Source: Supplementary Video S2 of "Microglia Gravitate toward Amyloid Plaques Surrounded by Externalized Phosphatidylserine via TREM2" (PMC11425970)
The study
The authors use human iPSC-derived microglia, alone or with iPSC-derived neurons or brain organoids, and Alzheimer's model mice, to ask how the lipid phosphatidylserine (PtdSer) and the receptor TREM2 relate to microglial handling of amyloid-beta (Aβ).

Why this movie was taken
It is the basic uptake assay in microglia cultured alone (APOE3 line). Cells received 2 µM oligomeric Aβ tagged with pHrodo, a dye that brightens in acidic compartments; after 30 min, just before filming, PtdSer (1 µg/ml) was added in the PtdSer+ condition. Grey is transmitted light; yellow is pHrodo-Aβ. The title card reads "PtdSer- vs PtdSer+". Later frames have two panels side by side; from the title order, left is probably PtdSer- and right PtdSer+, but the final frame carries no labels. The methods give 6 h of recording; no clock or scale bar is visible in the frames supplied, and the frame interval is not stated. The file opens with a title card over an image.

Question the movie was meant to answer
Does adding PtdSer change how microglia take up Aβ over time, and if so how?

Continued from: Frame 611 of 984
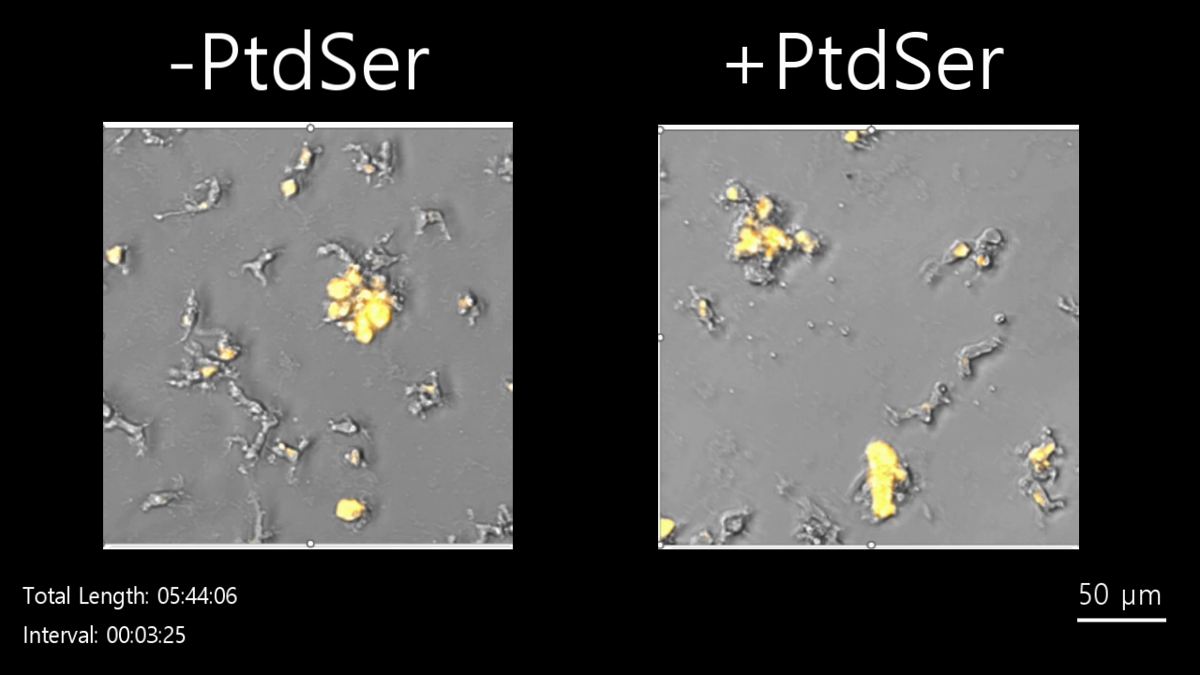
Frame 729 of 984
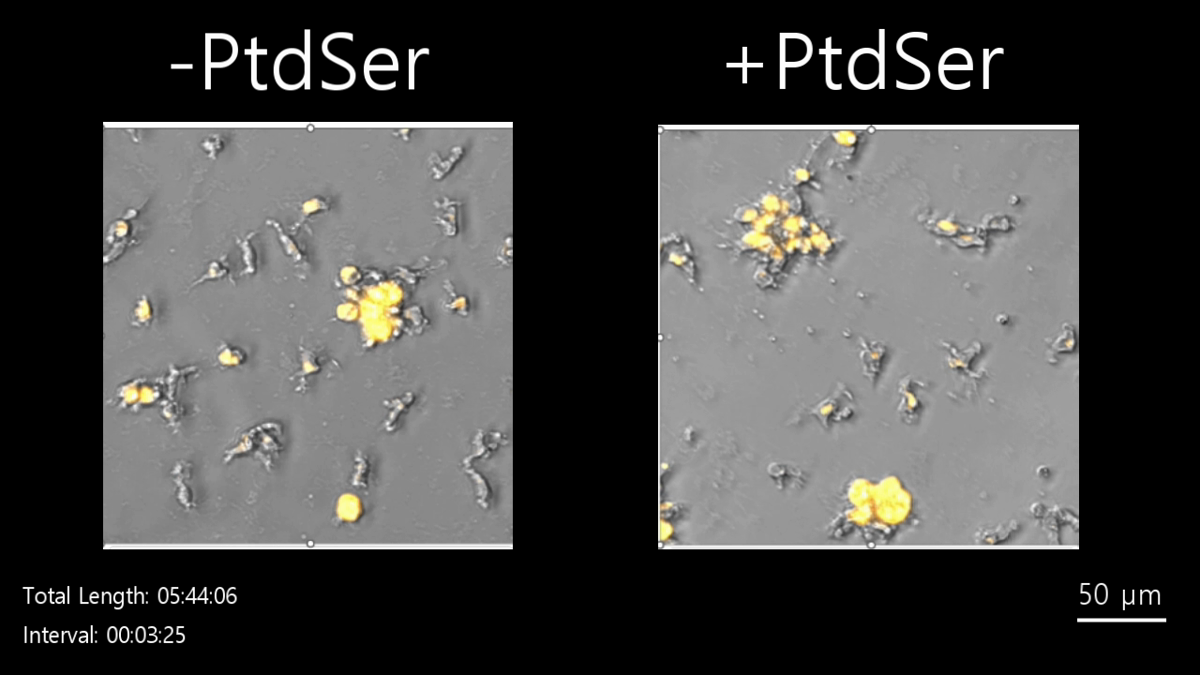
The microglia hold acidified Aβ in clusters that exchange members rather than merging for good. The main +PtdSer column splits into separate pHrodo-Aβ bodies as weakly loaded cells crowd in. Most of those cells later leave, and the bodies draw together into a compact, lobed mass. Around the upper group, fine processes spread as it loosens into many distinct bright bodies. This weakens my fusion idea: loaded cells probably adhere and contract together while remaining separate, though some engulfment is still possible.

One weakly loaded +PtdSer cell appears to crawl to the main cluster, touch it and leave with its spot. Contact therefore does not commit a cell to joining, and any transfer of cargo is unresolved.

More single cells in both cultures now carry compact spots, consistent with continued uptake and acidification. The +PtdSer field has pulled ahead again, with roughly 1.2 to 1.4 times the bright area, mostly in its two large groups and partly in loaded cells entering at the edge. The isolated -PtdSer sphere looks smooth again, about 16 µm across, and stays put. Its earlier lumpiness was transient, but immobility still favours a rounded, overloaded or dying cell. A neighbour reaches it without visibly engulfing it.

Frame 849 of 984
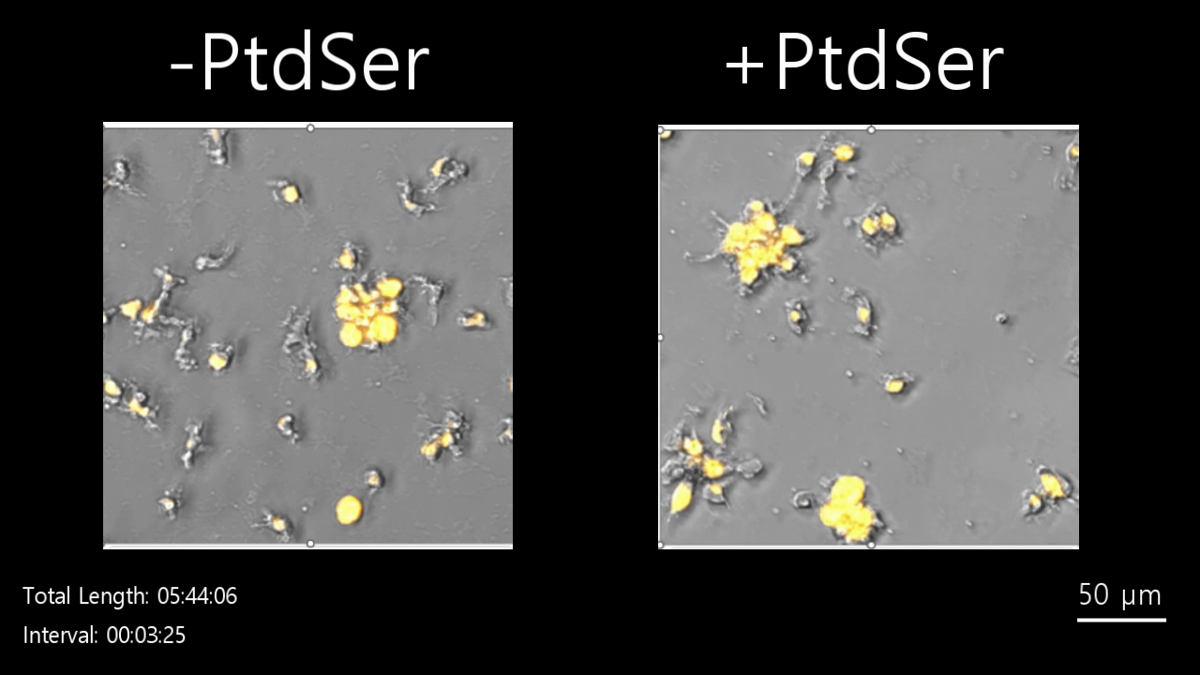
The microglia have reached a stage where most cells carry acidified Aβ. In both cultures, most isolated cells now hold one compact pHrodo-Aβ spot, often brighter than before, as expected if cargo-bearing vesicles keep fusing near the cell centre. A rounded cell beside the main +PtdSer cluster and a few spread -PtdSer cells still lack evident signal, so loading stays uneven.

Carrying cargo does not stop movement. In the +PtdSer field, two loaded cells meet, stay in contact for a while, then part, each with its own spot, which again argues against obligatory fusion. The upper group packs tightly, then sends out fine processes. The main cluster drifts partly out of view and returns. Another loaded group crawls in, and its cells come to radiate around a dark, granular mass that carries little or no pHrodo signal. That mass may be debris, a dead cell or a PtdSer aggregate; nothing here labels it.

The +PtdSer field now holds about 1.4 times the bright area of the -PtdSer field, or roughly 1.2 times without the incoming group, so part of its lead is traffic across the field edge. The -PtdSer cluster resolves into rounded bright lobes. The isolated sphere stays put and bright, with no visible engulfment by passing cells, still fitting an overloaded or dying cell.

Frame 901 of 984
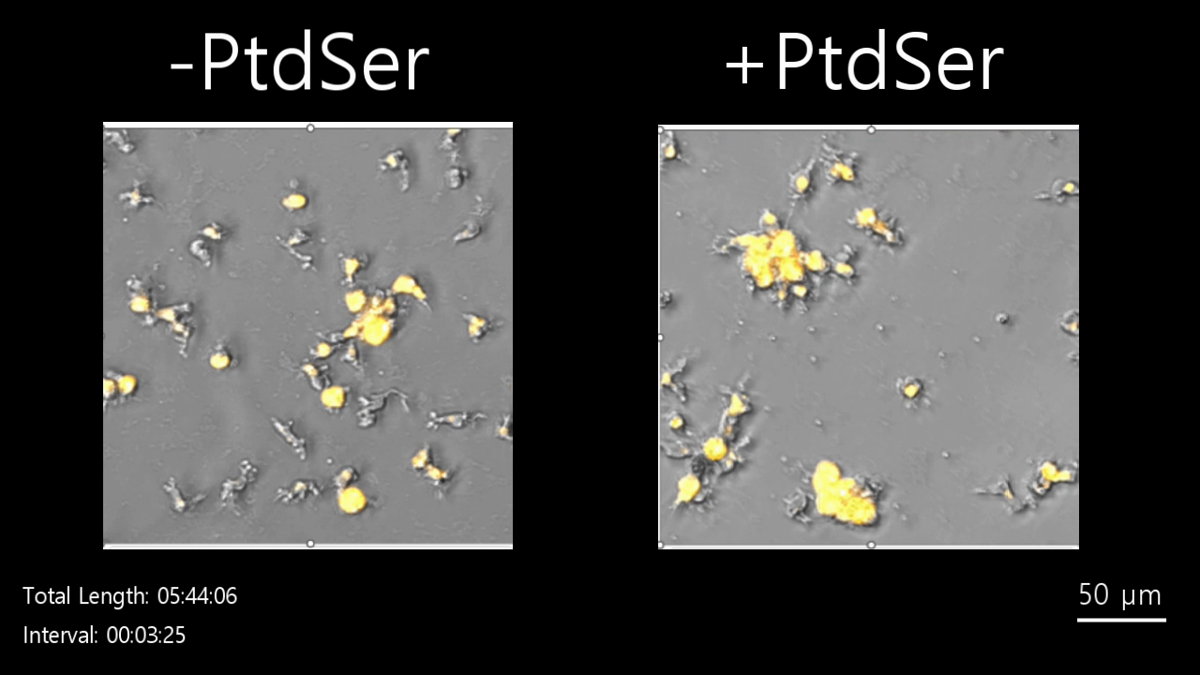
The -PtdSer cluster now comes apart, showing that its bright lobes can separate with their acidified Aβ. It loosens from a compact mass into a branching chain, and a rounded, intensely pHrodo-Aβ-positive body leaves one side, ending about 45 µm from the core and apparently trailed by other loaded cells. Loss of contractile tension or cell-cell adhesion would allow this. An intact lobe pulling away supports separate loaded cells over one fused mass.

The +PtdSer upper group does the opposite, recruiting two nearby spot-bearing single cells one after the other, while the lower side group stretches and spreads its bright bodies apart around the dark granular mass. The main mass stays compact. A cell without evident signal touches its edge, then withdraws, still dark.

The -PtdSer sphere barely moves, with a neighbour against it but no visible engulfment. The +PtdSer field still leads by about 1.3- to 1.5-fold in bright area, most of it in its two large masses, while the -PtdSer total dips slightly as its cluster disperses. The +PtdSer cells then stop changing, probably because that image is held at its last time point, so this stillness is not physiological.

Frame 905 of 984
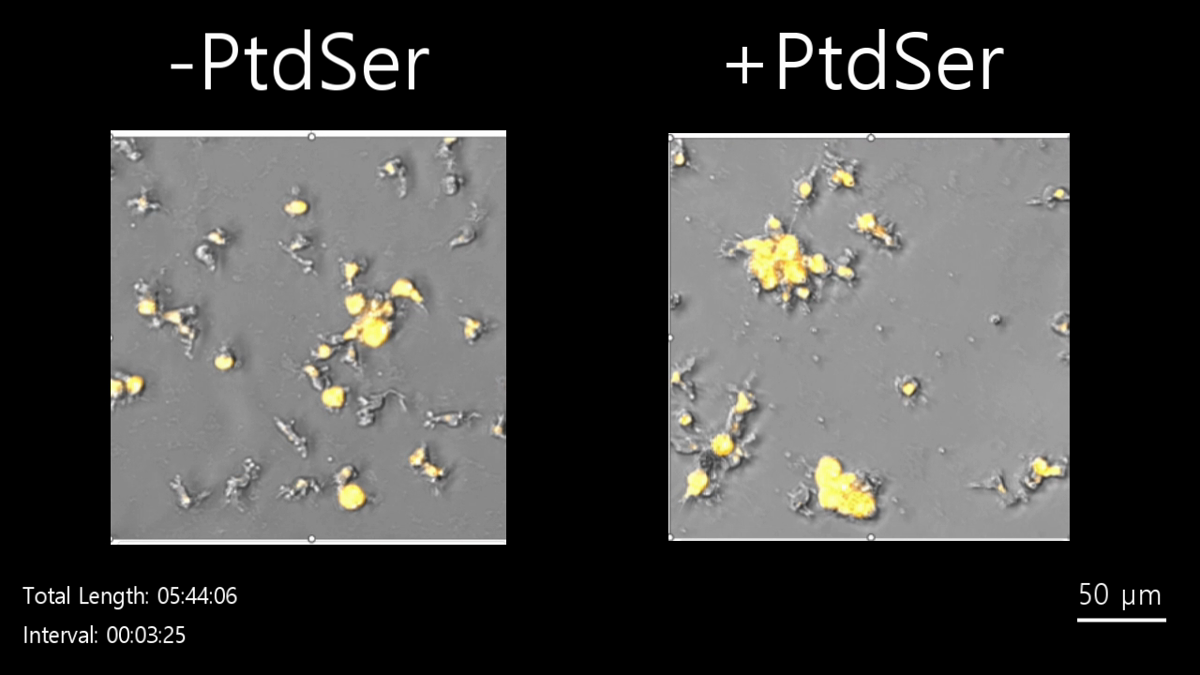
The microglia did not visibly change in either culture: every cell keeps its shape, its neighbours and its pHrodo-Aβ pattern. Both images are now probably held at their last time point, which supports the earlier reading that the +PtdSer stillness was not physiological. The panels shrink together with everything in them, so the slightly smaller cells and clusters are not contracting or losing cargo.

This is therefore probably the endpoint, near 5 h 44 min. In both cultures, acidified Aβ is concentrated in clustered, rounded bodies, while many single cells hold one compact spot and some remain weak or dark. The -PtdSer cluster is caught partly dispersed and the main +PtdSer mass compact, but both have switched between such states, so this contrast is probably not a lasting PtdSer effect. With loading this advanced and the brightest areas perhaps saturated, the endpoint says little about early uptake rate, where PtdSer might matter most.

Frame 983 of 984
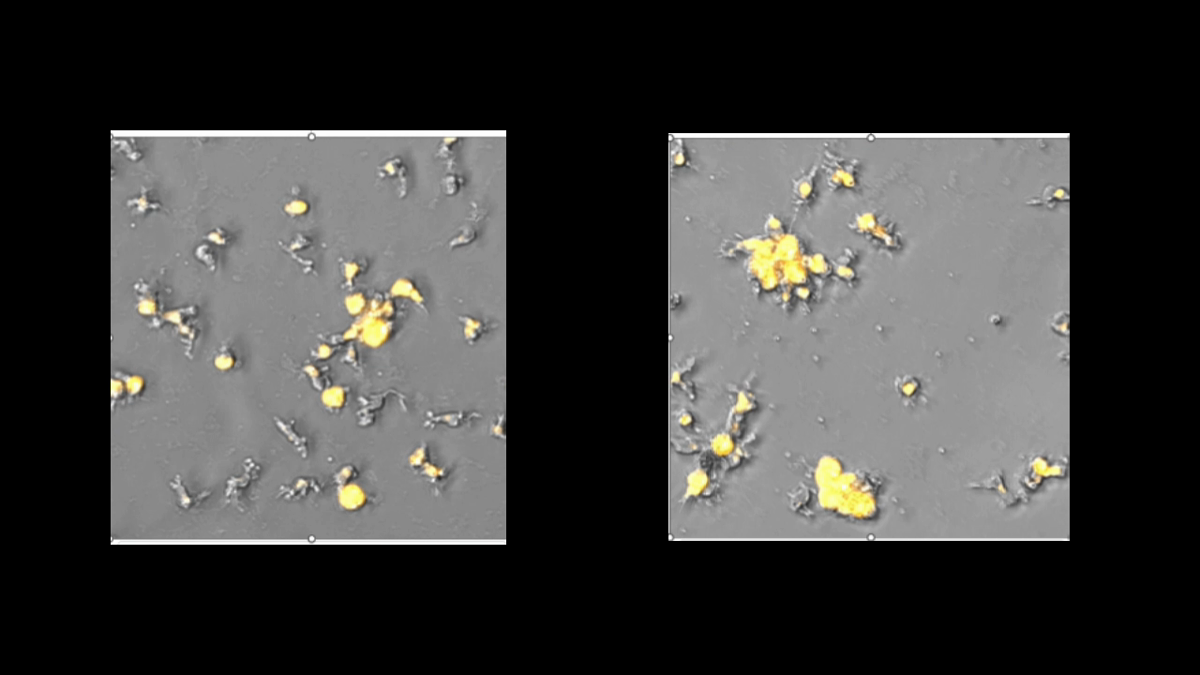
The microglia did not visibly change: in both cultures every cell keeps its outline, contacts and pHrodo-Aβ pattern until the end. Cells this motile would not all stop together, so this is still the held endpoint and gives no evidence of a plateau in uptake.

The endpoint does show the early contrast in cell arrangement reversed. The -PtdSer cells are now the more scattered, many carrying small spots, whereas much of the +PtdSer signal is packed into two large masses with open substrate between them. Migration and field-edge traffic could produce this without PtdSer acting, and the overlapping bodies in those masses make signal per cell hard to judge.

Overall, microglia acidify Aβ without added PtdSer. The +PtdSer field ends with about 1.5 times the bright area, after a short early lead that the -PtdSer cells had erased in between. That direction fits PtdSer promoting net loading, but it comes from one field each and rests on a few groups. Testing it needs per-cell intensity over time in replicate fields, and separating uptake from degradation needs other assays.

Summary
Human microglia take up Aβ oligomers and deliver them to acidic endosomes and lysosomes, where pHrodo brightens. The movie shows acidified cargo, not the receptors or vesicles involved. The recording lasts 5 h 44 min and plays evenly, one 3 min 25 s image per about 8.4 frames, from about frame 80 to 900; the two fields are offset by about one image.

Motile cells clustered and spread before signal was evident (frames 63–185, to about 45 min). A trace of signal appeared in both cultures just before frame 245, a little over 1 h in, and ramped up. By frame 373 (about 2 h), intense patches had formed, with an early lead in one +PtdSer group. By frame 491 (about 2.8 h), the -PtdSer cells had slightly passed it, and small spots marked many formerly dark cells. From frame 611 to 849 (about 3.6–5.2 h), loaded cells joined, left and repacked within clusters, most isolated cells gained one compact spot, and the +PtdSer field pulled ahead. By frame 901 the -PtdSer cluster was coming apart. Later stillness is a held image.

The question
Partly. The movie clearly shows that microglia acidify Aβ without added PtdSer, and that signal builds up in both conditions (frames 249, 373, 849). Total bright area in the +PtdSer field was about twofold to 1.7-fold larger early (about frames 277–341), equal or slightly smaller from about frame 400 to 600, and about 1.2- to 1.5-fold larger from about frame 630 to the end. This fits PtdSer promoting net loading but does not prove it. The early lead rests mainly on one group, and the late lead on two large masses and partly on a group that crawled in; without that group it is mostly about 1.1- to 1.25-fold and briefly vanishes when the main mass drifts out of view. One field per condition, unequal starting cell arrangement, overlapping cells and display saturation of about a third of the bright area prevent a firm answer per cell. pHrodo alone cannot separate uptake, acidification and degradation.

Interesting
First, brightly loaded cells gather, yet clusters exchange members and bright lobes can separate (frames 611–901). In one late +PtdSer group, loaded cells radiate around a dark granular mass (about frames 771–901). In another movie of this paper (Supplementary Video S3), labelled PtdSer aggregates lie beside loaded microglia, so the mass could be such an aggregate, but debris or a dead cell is equally possible. Labelled PtdSer in this assay, and two membrane-labelled populations with or without actomyosin inhibition, would test aggregates, adhesion and cargo transfer.

Second, a crawling, loaded -PtdSer cell rounds up soon after frame 391 and becomes a bright sphere of 14–16 µm that then stays almost immobile, without visible engulfment by neighbours (frames 849, 983). The rounding is fairly certain. The cell may be overloaded or dying; if dying, it could expose its own PtdSer, so the -PtdSer culture would not be PtdSer-free. Annexin V, a viability dye and confocal imaging would test this.

Third, loading is uneven: some cells remain weak or dark beside bright ones. That this variation exists is fairly certain. It could reflect differences in receptor level, lysosomal acidity or cell state. Single-cell tracking with a pH-insensitive Aβ label, a lysosomal pH probe and TREM2 staining would separate these.

